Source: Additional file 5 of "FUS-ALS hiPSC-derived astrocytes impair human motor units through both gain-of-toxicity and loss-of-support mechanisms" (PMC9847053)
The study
The authors make astrocytes from induced pluripotent stem cells of two ALS patients with FUS mutations (R521H and P525L) and from matching gene-corrected control lines (R521R and P525P). They characterise the astrocytes alone and then culture them with human motor neurons and muscle cells.

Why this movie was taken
It is part of the functional check of the astrocytes cultured alone. This file shows the R521R line, the CRISPR-Cas9 corrected control for R521H. Cells at about week 6 of maturation were loaded with the calcium dye Fluo-4 AM (green, brighter when calcium rises) and recorded without any described stimulus. Single panel, confocal microscope, 10X objective. The methods give 90 s per recording; the file has 78 frames, so about 1.2 s per frame if it covers the whole recording, which is not stated. No clock or scale bar is visible in the frames seen.

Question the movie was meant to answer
Does the calcium signal in these control astrocytes change over time, and if so, in which cells and by how much?

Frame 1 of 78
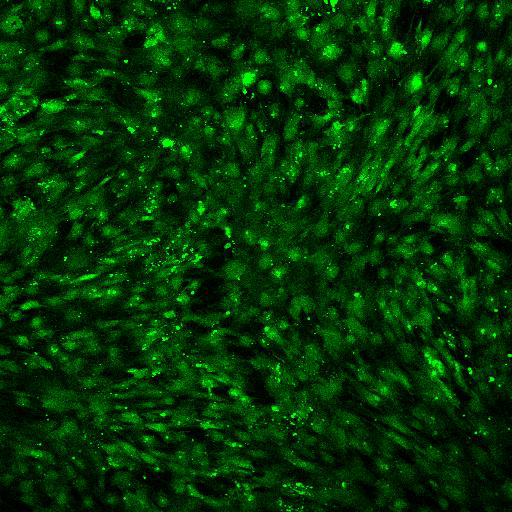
These gene-corrected astrocytes have grown into a dense, nearly continuous sheet, with elongated cells lying side by side in sweeping streams and rounder, broader cells between them. Each cell has taken up Fluo-4 AM and its esterases have trapped the dye inside, so brightness follows free cytosolic calcium but also dye load and cell thickness.

In astrocytes generally, pumps hold cytosolic calcium near 100 nM, and IP3 receptors release it from the endoplasmic reticulum in transients lasting seconds to tens of seconds. Gap junctions and released ATP can pass such signals to neighbours. With no stimulus described, the recording asks whether these cells produce such transients spontaneously, and whether they do so singly or together.

At the start most cells hold a dim to moderate signal, as expected if the sheet is largely at rest, while a scattered minority of somata are much brighter. Those could be caught mid-transient, but could equally be thick, rounded or dying cells with high calcium or extra dye; one frame cannot separate these. The clustered bright specks are probably dye held in lysosomes or other organelles, or debris, rather than local calcium release. Only cells that rise and fall against this baseline will count as active.

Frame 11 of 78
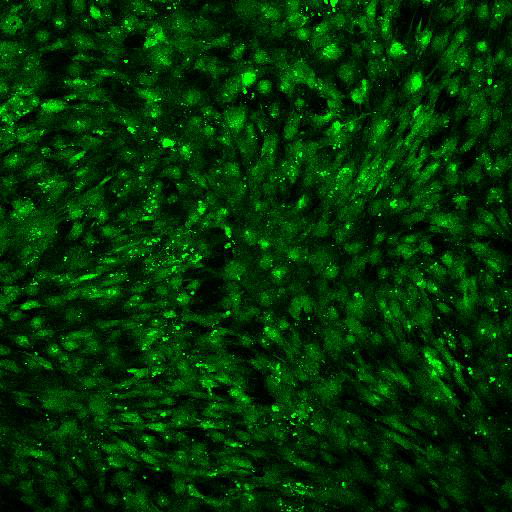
A few astrocytes already change their calcium in these ten frames, roughly 12 s if the file spans the full recording, though faintly, and most of the sheet stays near rest. At the top of the sheet, feathery processes beside an oval soma go from near background to faintly visible between frames 6 and 8, and stay raised. A small cell above the centre rises by about half between frames 7 and 10, and a patch beside the specks near the centre jumps at frame 5 and then relaxes. No signal passes from cell to cell.

Other cells are coming down: two moderately bright cells, one at the left edge and one right of centre, lose about a quarter to a third of their signal, so they were probably caught late in a transient as pumps cleared calcium.

The brightest somata hold nearly the same intensity. That fits heavy dye load, rounded thickness or persistently raised calcium in stressed cells, although a few sit at the display ceiling, where a further rise would not show. The bright specks also persist in place, as expected for compartmentalised dye or debris.

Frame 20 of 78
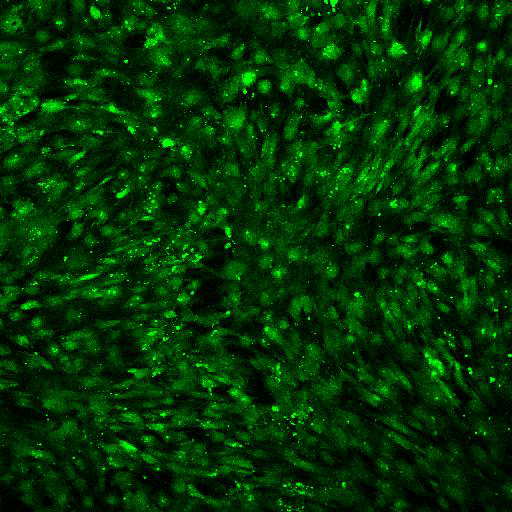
Single astrocytes now raise their cytosolic calcium strongly while the sheet around them stays at rest. Near the large bright soma in the upper-left stream, an elongated cell climbs from near background at frame 13 to about three times that signal by frame 16, along a short process as well as its body, and is still raised at frame 20. A spindle-shaped cell in the lower-left stream starts rising at frame 12 and peaks near frame 18. A third cell, several cell lengths from the first, begins slowly around frame 15, then jumps at frame 20. At the left edge of the lower half, a narrow cell jumps within a frame at frame 16 and has lost about half of its rise by frame 20.

Rises over about 1 to 6 s fit IP3-receptor release from the endoplasmic reticulum, though the dye cannot identify the source. Decline begins almost at once in the narrow cell and the first elongated cell, so clearance or falling release follows soon after the peak, without a flat plateau. The active cells are far apart and those between them do not light up in turn, so independent firing fits better than a gap-junction or ATP wave. The persistently bright somata still do not change.

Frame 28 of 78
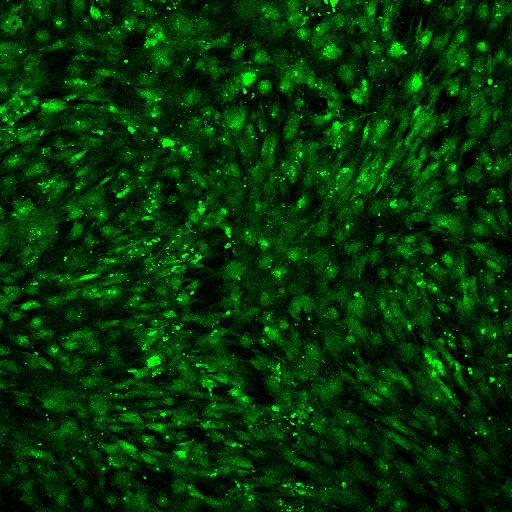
The first active astrocytes are now clearing their calcium while others, elsewhere in the sheet, begin to fire. The elongated cell in the upper-left stream, raised since frame 15, and the lower-left spindle cell have each lost a little under half of their rise by frame 28, about 15 s after onset if the file spans 90 s, and neither is back to rest. Fast onset and slower decline make these true transients, and the decline probably reflects SERCA and plasma-membrane pumps clearing calcium as release subsides.

A compact cell a few cell lengths from the fading spindle cell brightens from about frame 21 and stays up. Higher in that region, a compact soma beside a speck-rich patch climbs from frame 22, then jumps at frame 27 to among the brightest cells and is still high at frame 28. This slow foot before a fast upstroke fits calcium building up until IP3 receptors open regeneratively, though that is inferred. In the upper-right stream, an elongated cell triples its signal between frames 22 and 25. No front crosses the cells between them, so independent firing still fits best, although local ATP signalling cannot be excluded. Most of the sheet remains at rest.

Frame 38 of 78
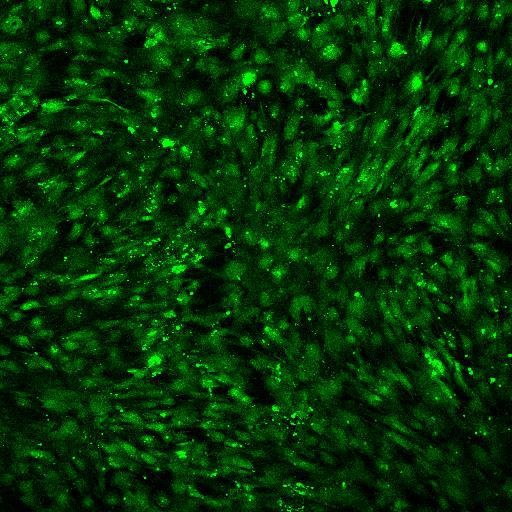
Single astrocytes keep firing, each on its own schedule, and in the upper-left stream calcium moves along one long, thin process. The far end of that process lights from about frame 30 and peaks near frame 33; the part closer to the cell row reaches its peak only around frame 39. The first active cell's soma, just beside it, is back to rest by frame 36 while the process is bright, so this is a separate process or cell, not a new rise in that soma. A signal that takes several seconds to travel along one process fits release passing between neighbouring IP3-receptor sites on endoplasmic reticulum in the process.

Beside the speck-rich patch near the centre, a compact soma climbs gradually from about frame 27 and is still climbing at frame 38. The feathery processes at the top, faint since frame 7, rise again and stay up. Meanwhile a small soma farther up and to the left of the central patch, bright at frame 28, has lost most of its rise, and the upper-right cell has nearly recovered. Newly active cells elsewhere are separated by quiet ones, so independent firing remains the better reading there. Most of the sheet stays near rest.

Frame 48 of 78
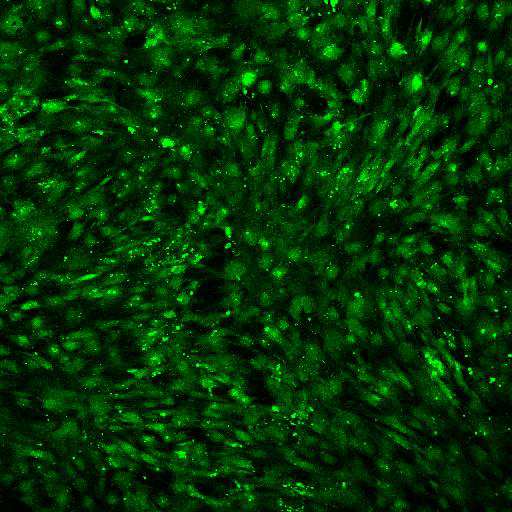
Several of the recently active astrocytes now clear their calcium, while a few others begin smaller rises. The compact soma beside the speck-rich patch near the centre peaks at frame 40, and a rounded soma farther below it falls from frame 38; each has lost about two thirds of its rise by frame 48 and keeps some signal. The decline takes 10 s or more, if the file spans 90 s, which fits pumps lowering calcium as release or entry subsides; bleaching is unlikely, because the persistently bright somata and most of the sheet hold their signal.

In the upper-left stream, the first active cell rises again from about frame 41, after a return to rest, and regains about half of its earlier amplitude. A second rise in the same soma is expected if IP3 receptors recover from inactivation and stores refill, although that is inferred. The far end of the thin process beside it has dimmed, while its signal reaches the part nearest the cell row only now. In the lower left, an oval soma doubles its signal between frames 38 and 43 and has begun to fall.

The two main fading somata overlap in time, but the cells between them show no matching change, so this need not mean coordination.

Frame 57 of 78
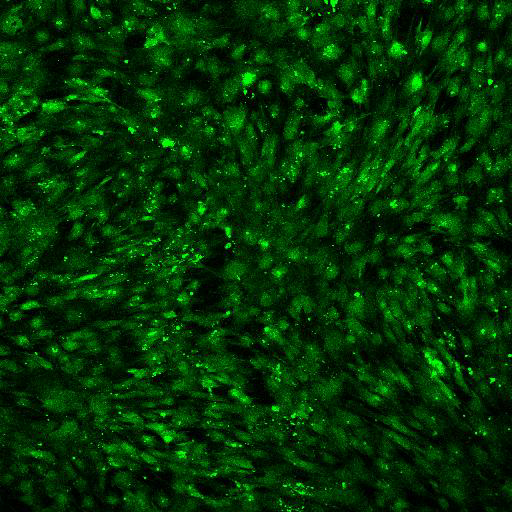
Several astrocytes begin new calcium rises while the rest of the sheet stays near rest. In the upper-left stream, an elongated cell above the thin process more than doubles its signal between frames 54 and 57. It was flat until now, so this is its first event in the recording and not a repeat by the cell that fired at frame 15, whose second, smaller rise passed its peak near frame 50. Along the thin process, the calcium signal has meanwhile reached the end nearest the row of somata, and a small speckled cell at that end rises too. The order along this stretch would fit slow local spread, but only as a possibility.

In the lower-left stream, a compact soma climbs gradually from near its neighbours' level at frame 48 and nearly doubles by frame 57. Near the middle of the sheet, a small cell triples its signal in one frame at frame 51 and is half recovered by frame 55, a far shorter transient than most. These sites are far apart with no signal crossing the cells between them, which favours local, cell-by-cell triggering. The soma beside the speck-rich patch returns to rest and does not fire again.

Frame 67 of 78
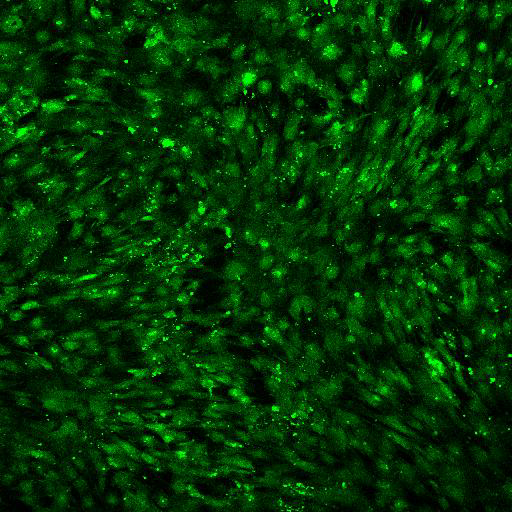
New astrocytes raise their calcium as some of those that fired around frame 57 recover, so activity keeps passing from one set of cells to another while most of the sheet rests. At the left edge of the upper-left stream, a soma just below a speck-rich cell speeds up a slow climb, going from moderate at frame 57 to among the brightest at frame 62, about 6 s if the file spans 90 s, and stays there at frame 67. A gradual climb and a long plateau fit store release prolonged by calcium entry, though the signal is close to the display ceiling, which could flatten the top. At the top of the sheet, a rounded cell does the opposite: it almost triples its signal in one frame at frame 63, then loses about half of that rise by frame 67.

Farther along the upper-left stream, the elongated cell raised at frame 57 has lost about two thirds of its rise, and its neighbouring thin process fades almost to background. The compact lower-left soma falls by only about a third of its rise and remains clearly raised, so its recovery is incomplete. The edge soma was already climbing when the elongated cell fired, so nothing here shows that one triggered the other.

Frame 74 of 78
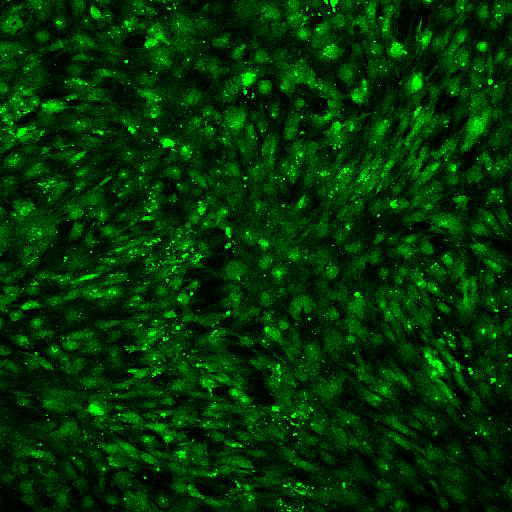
Separate astrocytes are still starting new calcium rises near the end of the recording, while most of the sheet stays at rest. A broad, elongated cell in the upper-right stream climbs steadily from moderate at frame 67 to more than twice that signal at frame 74 and is still rising. In the lower left, a soma at its resting level through frame 72 begins to brighten at frame 73 and is among the brightest at frame 74, so its calcium rose within about two frame intervals (2.3 s if the file spans 90 s). That abrupt onset fits regenerative release, in which calcium promotes further opening of IP3 receptors, though the dye cannot show the source.

In the same two frames, a small branched cell end higher in that region brightens from near background, which may be calcium rising in fine processes, and the patch beside the specks near the centre that jumped at frame 5 jumps again. The near-simultaneous onset at three sites could be chance or a shared trigger; the cells between them show no matching change, so a trigger is not shown. The left-edge soma raised since frame 62 is still bright, making its plateau at least about 14 s on the same timing.

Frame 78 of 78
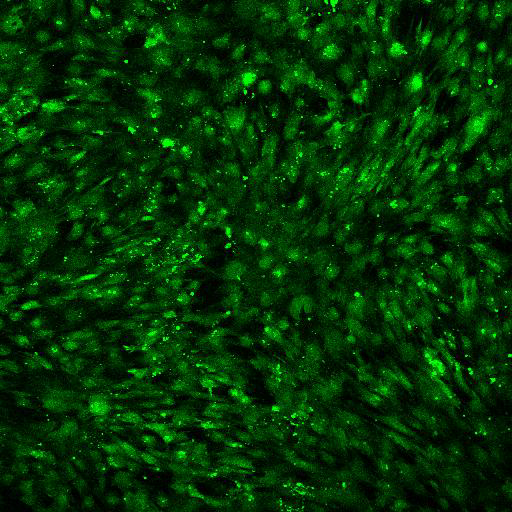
The lower-left soma that fired at frame 74 spreads its calcium rise through the cell and then begins to clear it. The signal starts compact at one side, reaches the far side two to three frames later and fills a rounded area about half as large again by frame 76. By frame 78, about 5 s after onset if the file spans 90 s, the starting side has dimmed clearly while the total signal has fallen only about a tenth from its peak, so much of the dimming is spread and clearance has only begun. This fits release beginning in one part of the cell and crossing the rest of its cytoplasm. Calcium entering a damaged cell could look similar, and the recording ends too soon to tell.

Its immediate neighbours do not follow, but a small lower-left cell that had dimmed slowly through the first half brightens again at frames 76–77. The left-edge soma loses part of its rise, and the broad upper-right cell stays raised.

Over the recording, these control astrocytes signal spontaneously: about two dozen scattered sites raise their signal clearly, many by two- to fivefold, for about 5 s to over a minute. Most of the sheet stays at rest, and no wave crosses it.

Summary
These gene-corrected astrocytes form a dense sheet that mostly rests at low cytosolic calcium, while scattered single cells raise it spontaneously. Times assume 78 frames span 90 s. Faint changes occur in the first 12 s. Strong rises begin at frames 12–16 (about 14–18 s) in an elongated upper-left cell, a lower-left spindle cell and a left-edge cell, and a third elongated cell follows by frame 20. New cells then fire in almost every interval: frames 21–27, 30–40, 38–43, 50–63 and 67–77. Rises take from one frame to about 10 s. Half-height durations run mostly from about 5 to 21 s, and some last over a minute.

Fast onset and slower decline fit IP3-receptor release from the endoplasmic reticulum, perhaps prolonged by calcium entry, then clearance by pumps. That mechanism comes from other work; Fluo-4 does not identify the source. Quiet cells lie between most active ones, and no wave crosses the sheet, although calcium creeps along one process in the upper-left stream.

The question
Yes, calcium changes over time, in a scattered minority: about two dozen sites among several hundred cells, roughly one in twenty. They lie in the upper-left stream, the lower left, near the central speck-rich patch, along the top and in the upper right. Frames 12–46 show rise and recovery most clearly. Persistently bright somata barely change, so brightness alone does not mark activity, and a few are at the display ceiling.

How much: the clearest cells go to about two to five times their resting signal, without background correction and sometimes close to the ceiling, so these are not calcium concentrations. In another line of human iPSC-derived astrocytes recorded for 5 min, most cells were active and signals often passed to neighbours [PMC8834281]; 90 s here would miss cells that fire rarely. The companion recording of the mutant R521H line, at similar overall brightness, has 88 abrupt onset sites against 25 here by the same count. One field per line cannot show that the mutation causes this.

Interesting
1. Transient duration varies widely. A small cell near the middle is half recovered in about 5 s, the first upper-left cell lasts about 18 s at half height, and a compact lower-left cell raised by frame 24 still keeps about 70% of its rise at frame 78, over a minute later. In an astrocyte cell line, spontaneous transients averaged 9 s at half height [PMC9364045]. Prolonged calcium entry or weak clearance could explain the long one. Confidence in the durations is high, low in the cause; removing external calcium or blocking store-operated entry would test it.

2. The upper-left stream shows both repeat firing and slow spread. The same soma fires at frame 15 and again at frames 41–60, at about half the amplitude. Beside it, calcium advances along one thin process from its far end (frame 30) to the cell row (frames 48–51), about 24 s, and two cells there rise around frame 55. Confidence in the advance is fairly high, low that it triggered those cells. Sparse GCaMP labelling would separate cells; blocking P2 receptors or gap junctions would test coupling.

3. The late lower-left event starts at one side of the cell at frame 74 and reaches the far side two to three frames later. Total signal rises until frame 76, so this is spread of calcium and not only redistribution of dye; whether it is release or entry through damage is open. Faster, higher-magnification imaging with a membrane-integrity dye would distinguish them.

